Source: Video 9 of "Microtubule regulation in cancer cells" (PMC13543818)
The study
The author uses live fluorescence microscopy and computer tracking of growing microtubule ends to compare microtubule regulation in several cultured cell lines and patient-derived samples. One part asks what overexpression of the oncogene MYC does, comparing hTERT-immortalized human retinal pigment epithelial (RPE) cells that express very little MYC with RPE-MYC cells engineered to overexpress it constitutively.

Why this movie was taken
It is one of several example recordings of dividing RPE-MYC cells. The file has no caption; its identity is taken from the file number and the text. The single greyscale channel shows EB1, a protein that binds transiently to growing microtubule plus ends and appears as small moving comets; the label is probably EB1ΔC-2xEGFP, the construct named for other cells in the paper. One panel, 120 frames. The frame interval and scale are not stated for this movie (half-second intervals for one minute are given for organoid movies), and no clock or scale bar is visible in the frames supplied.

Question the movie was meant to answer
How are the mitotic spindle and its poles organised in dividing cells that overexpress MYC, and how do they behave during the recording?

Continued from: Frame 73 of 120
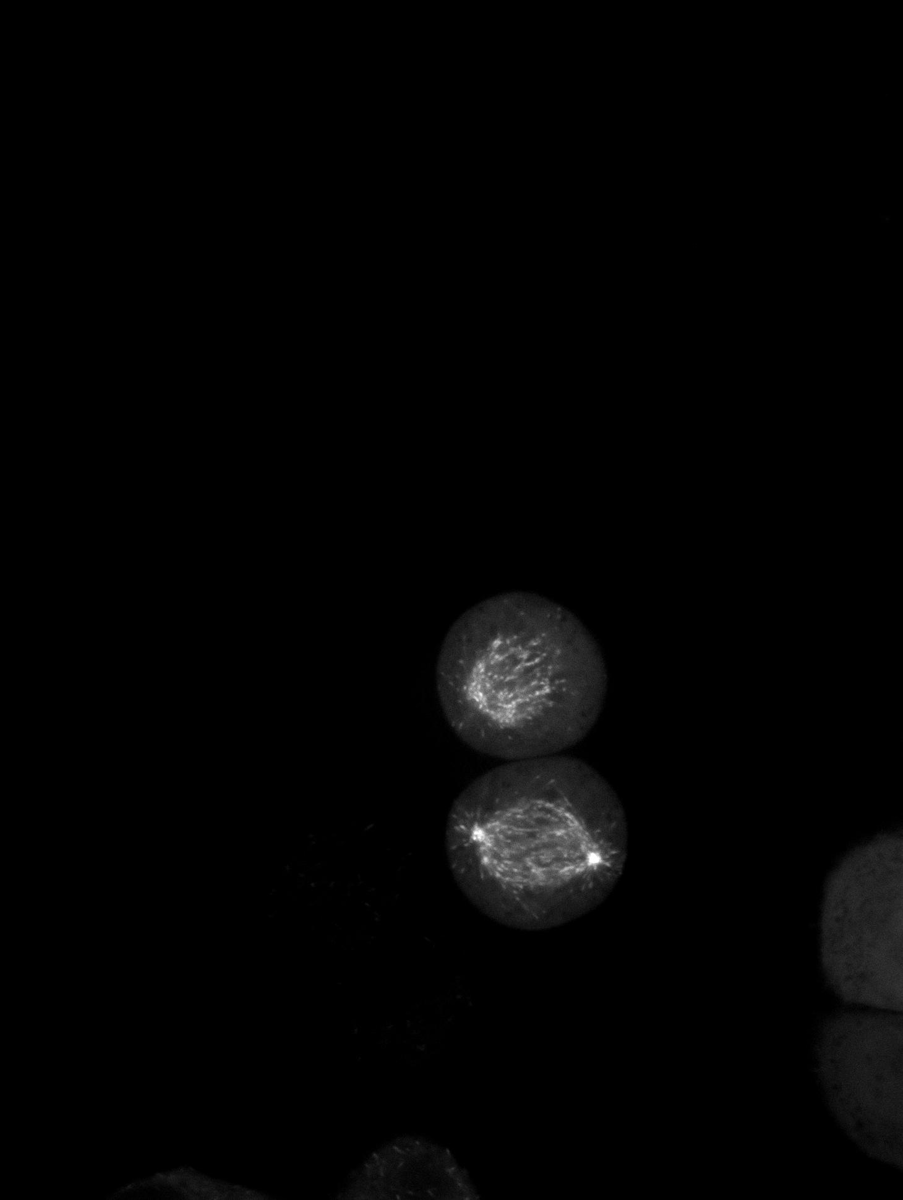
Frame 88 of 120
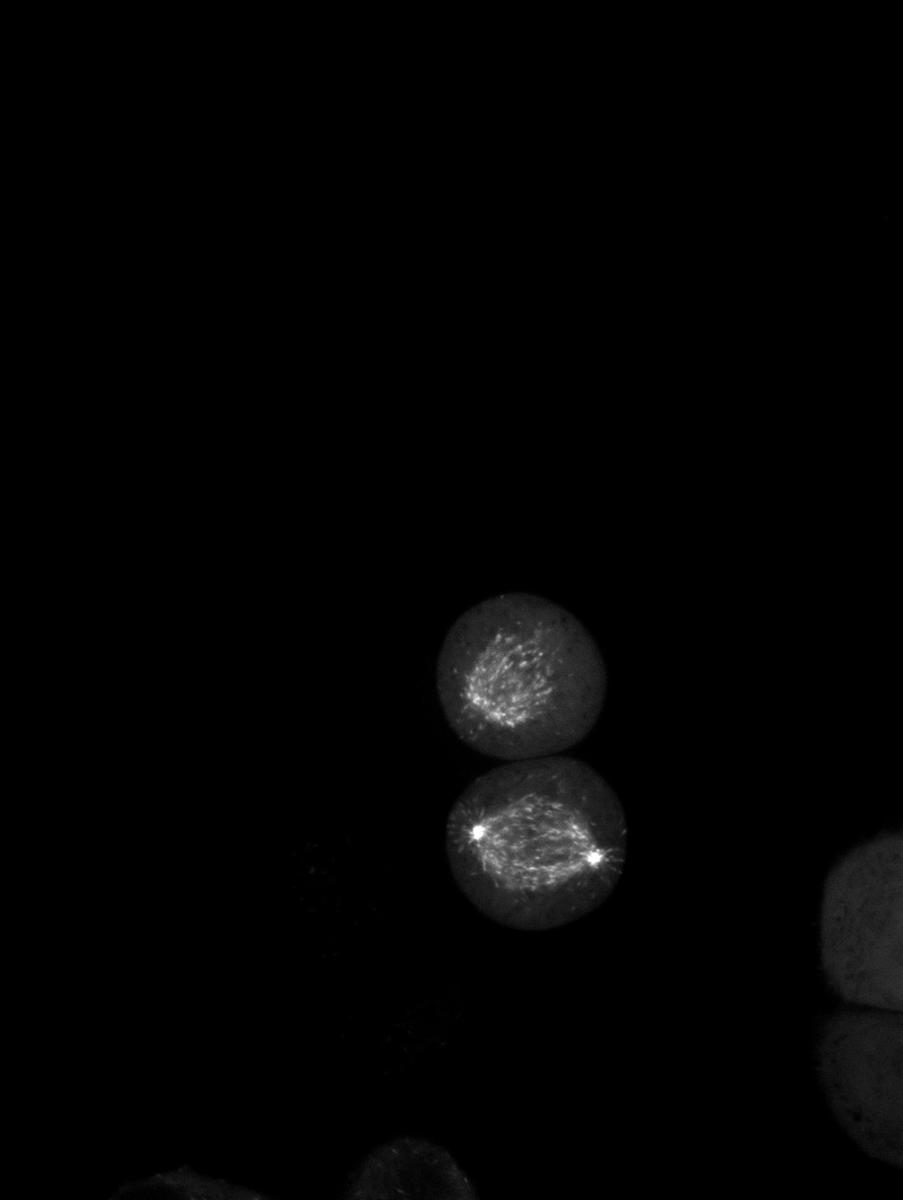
The lower cell's spindle reaches a balanced bipolar state, with both poles intense together. The slightly smaller, speckled pole fills in from about frame 81 to a round, intense focus with a full aster, while the opposite pole stays compact and intense. One pole gaining without the other losing fits a spindle lying nearly level, with both centrosomes close to the focal plane; a brief rise in microtubule growth at that pole could add to it. The two poles barely move and their separation is unchanged, so the earlier small axis turn has not continued. Comets still turn over within the arcs, which is consistent with balanced forces holding spindle length before anaphase.

In the upper cell, comets still run from a broad, blunt end in roughly parallel paths, without gathering to one corner as before. By frames 84–88 this end is denser at both its corners, so it may be a poorly focused or divided pole, or one lying outside the plane; its partner is still unseen. Neither cell forms a furrow.

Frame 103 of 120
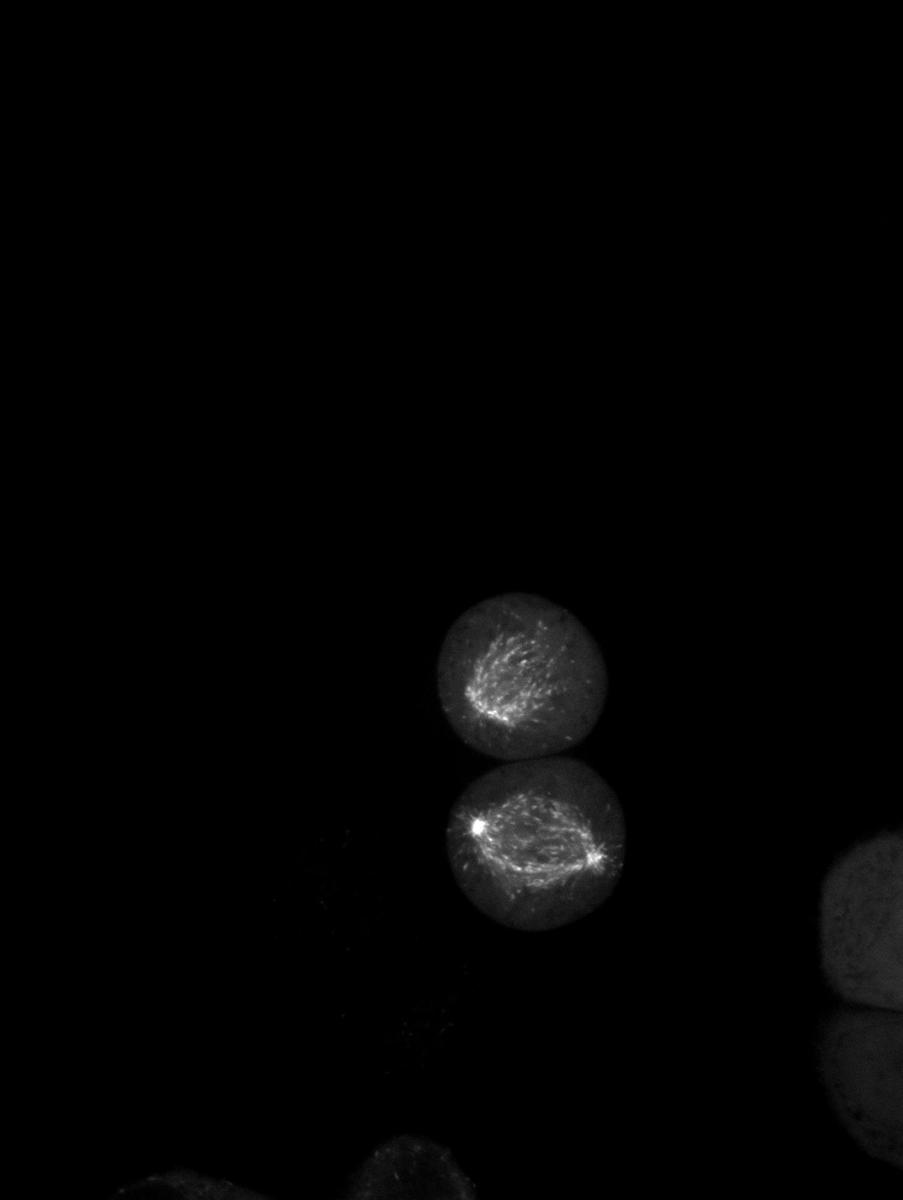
The lower cell's spindle loses its brief balance while staying bipolar. Both poles remain compact and intense through about frame 95. From frames 96–98 the pole farther from the upper cell shrinks to a small star, while its partner stays large and intense. The fading pole keeps its radiating aster, so its centrosome has probably moved slightly out of the focal plane rather than stopped nucleating microtubules. The intense pole edges toward the upper cell, turning the axis by about three degrees by frame 99; uneven cortical forces could do this, but so could changing tilt. From about frame 90 comets crowd into a band along the outer arc facing away from the upper cell, densest around frames 94–100 and still clear at 103. These are probably tips growing along bundled spindle microtubules now in focus.

In the upper cell, the blunt end sharpens into a dense edge by frames 98–103 with comets fanning away from it, still broad rather than point-like. The brightest part now lies on the side of this edge nearer the lower cell, while the earlier corner stays dense, so comets are gathered at more than one place along it. Its second pole remains unseen. The lower spindle's length holds and neither cell furrows, so anaphase is not evident.

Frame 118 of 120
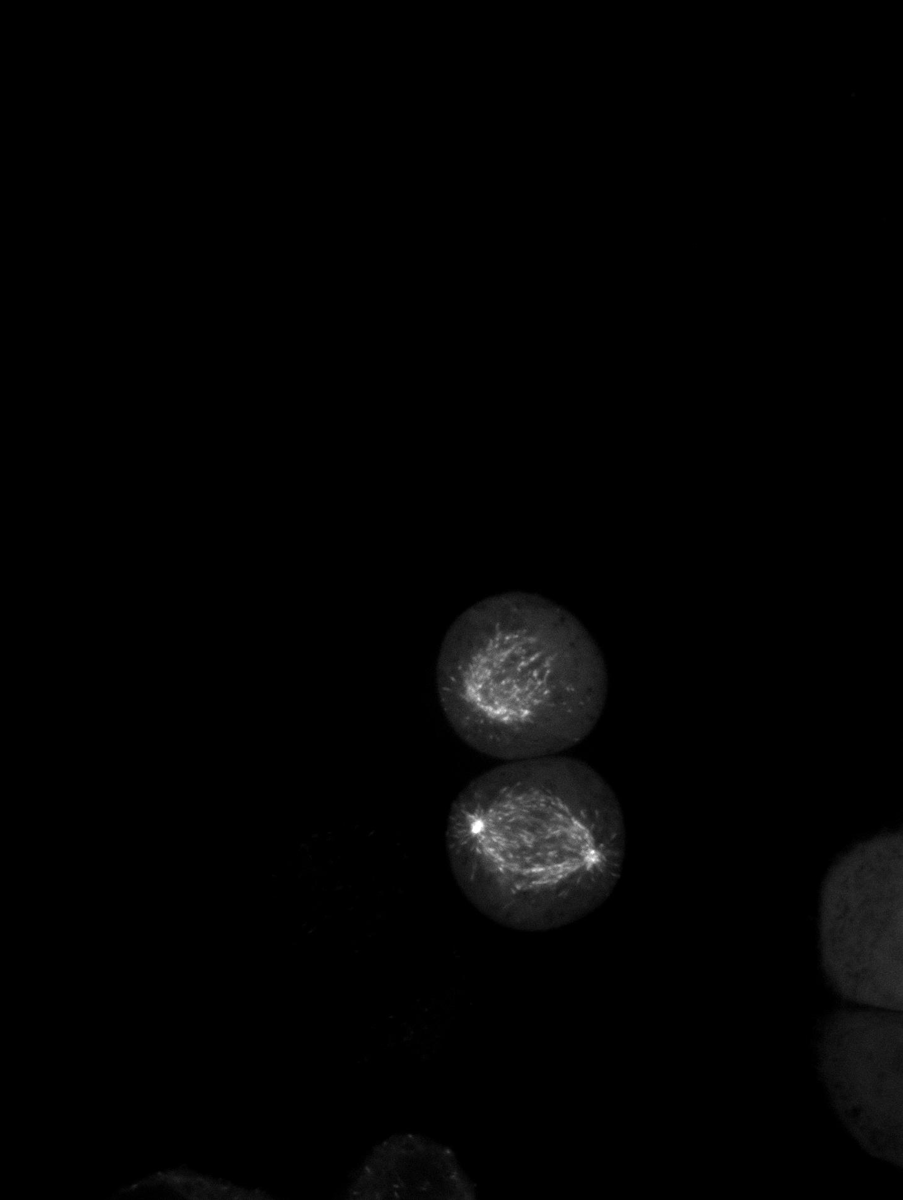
The lower cell's spindle nears the end of the recording as it began, as a standing bipolar structure whose microtubules keep turning over. The pole farther from the upper cell briefly condenses into a compact focus around frames 105–111, so its fading did not continue. By frame 118 both poles are somewhat smaller, yet both still send out clear asters, including long comets near the cortex. Poles shrinking together do not fit the see-saw; a small depth shift of the whole spindle or the focal plane is likelier than lost nucleation. The dense comet band along the outer arc loosens into separate streaks as growing tips are replaced. Pole separation hardly changes.

In the upper cell, the dense edge rounds into a broad, speckled rim. A bright spot flares on it around frames 111–113, close to where the edge was densest at frames 98–103, and then fades. The spot itself is brief, probably a cluster of growing tips, but its return to the same part of the rim leaves open a second focus there. Its pole organisation remains unresolved.

Neither cell enters anaphase. The lower RPE-MYC spindle therefore shows that focused, two-pole organisation can persist under high MYC; MYC's effect cannot be judged from this movie alone.

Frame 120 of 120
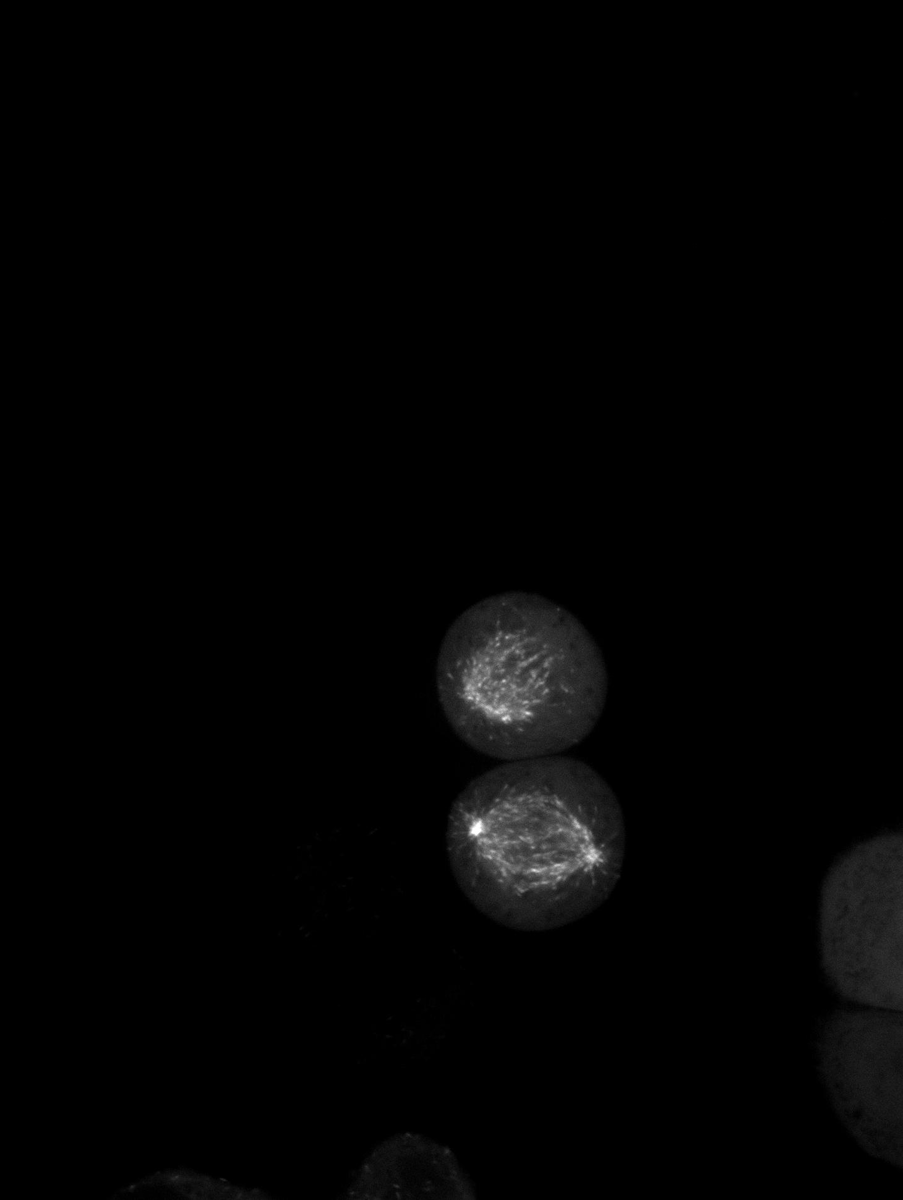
Both spindles hold their architecture through the last two intervals, and only the growing tips within them change substantially. In the lower cell, EB1 comets along the arcs and in the asters shift position, while both poles hardly move and keep the same separation. The pole farther from the upper cell becomes a little more diffuse, in line with the fading that began around frame 112, but its aster still radiates, so it has most likely moved slightly deeper out of the plane. The upper cell keeps its broad, speckled rim with comets fanning away and no visible second pole.

Such short-term stability amid moving comets fits a metaphase-like spindle, in which growth, shrinkage and motor forces balance. In other cells, the spindle checkpoint holds this state until the chromosomes are properly attached, but without labelled chromosomes I cannot tell whether the checkpoint is active here. Neither cell has entered anaphase, so the movie leaves open whether the lower cell's two focused poles go on to divide its chromosomes accurately.

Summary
In mitosis, microtubules grow from poles with plus ends outward, while motors and crosslinkers keep the poles focused and separated. EB1 marks only growing tips, so the movie shows where microtubules are being added. Times are frame numbers because the interval is unknown.

The lower RPE-MYC cell keeps a bipolar spindle from frame 1 to 120, with comets renewing its arcs and asters at nearly constant pole separation. Its poles alternate in intensity: the pole nearer the upper cell dominates at frame 1, its partner becomes compact by 22, fades by 37, recovers by 48 and dominates at 58. Both are intense around 73–95, then the far pole fades, recovers around 106–111 and ends more diffuse. Tilt, spindle motion or focus drift explains this better than repeated centrosome remodelling. The axis also rocks in the plane: it turns about seven degrees between frames 22 and 53, swings back about five by 67, then returns to a similar or slightly larger angle by 99.

The upper cell's comets travel mostly away from one dense end, with few coming back, whereas the middle of the lower spindle has comets moving both ways in nearly equal numbers. The plane therefore probably cuts mainly one half of the upper spindle. Neither cell enters anaphase.

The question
Partly answered. In the lower cell, high MYC is compatible with a bipolar spindle with two focused poles and active asters, clearest at frames 22 and 88. Those poles hold their separation while the axis wobbles by several degrees (frames 22, 53, 67 and 99), and their intensity alternates without visible splitting or a lasting additional pole. The upper cell's organisation is unresolved: frames 1, 22, 88 and 120 show a broad end without a visible partner. Its one-way comets, which also advance more slowly in the plane than the lower cell's, favour a tilted spindle, but poor focusing at the visible end remains possible. One plane cannot separate spindle motion in depth from focus drift. Without low-MYC controls, the movie cannot say what MYC causes, and it cannot test segregation because anaphase is not reached.

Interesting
1. The lower spindle rocks back and forth by several degrees within a still cell outline (frames 22, 53, 67 and 99). In human cells, cortically anchored dynein is thought to pull on astral microtubules and orient the spindle (PMC6240335). I am fairly sure of the in-plane motion, but not of its cause. Three-dimensional pole tracking, with and without dynein or LGN inhibition, would test this.

2. The upper cell's broad end carries dense patches at two recurring places, one present through most of the movie and the other strongest around frames 8–25 and from about 83 onward. They could mark a split pole or extra centrosomes, or simply bundles crossing the plane of a tilted spindle. My confidence is moderate that the two places are real and low in any cause. Z-stacks with centrin and pericentrin markers would count centrioles and show whether the pole is divided.

3. The lower cell's poles change EB1 intensity repeatedly, and the upper cell does not consistently change with them. Optical or positional causes are most likely, but fluctuating nucleation remains possible. Fast z-stacks with a constant centrosome reference, plus γ-tubulin, would separate these, compared between RPE and RPE-MYC cells.

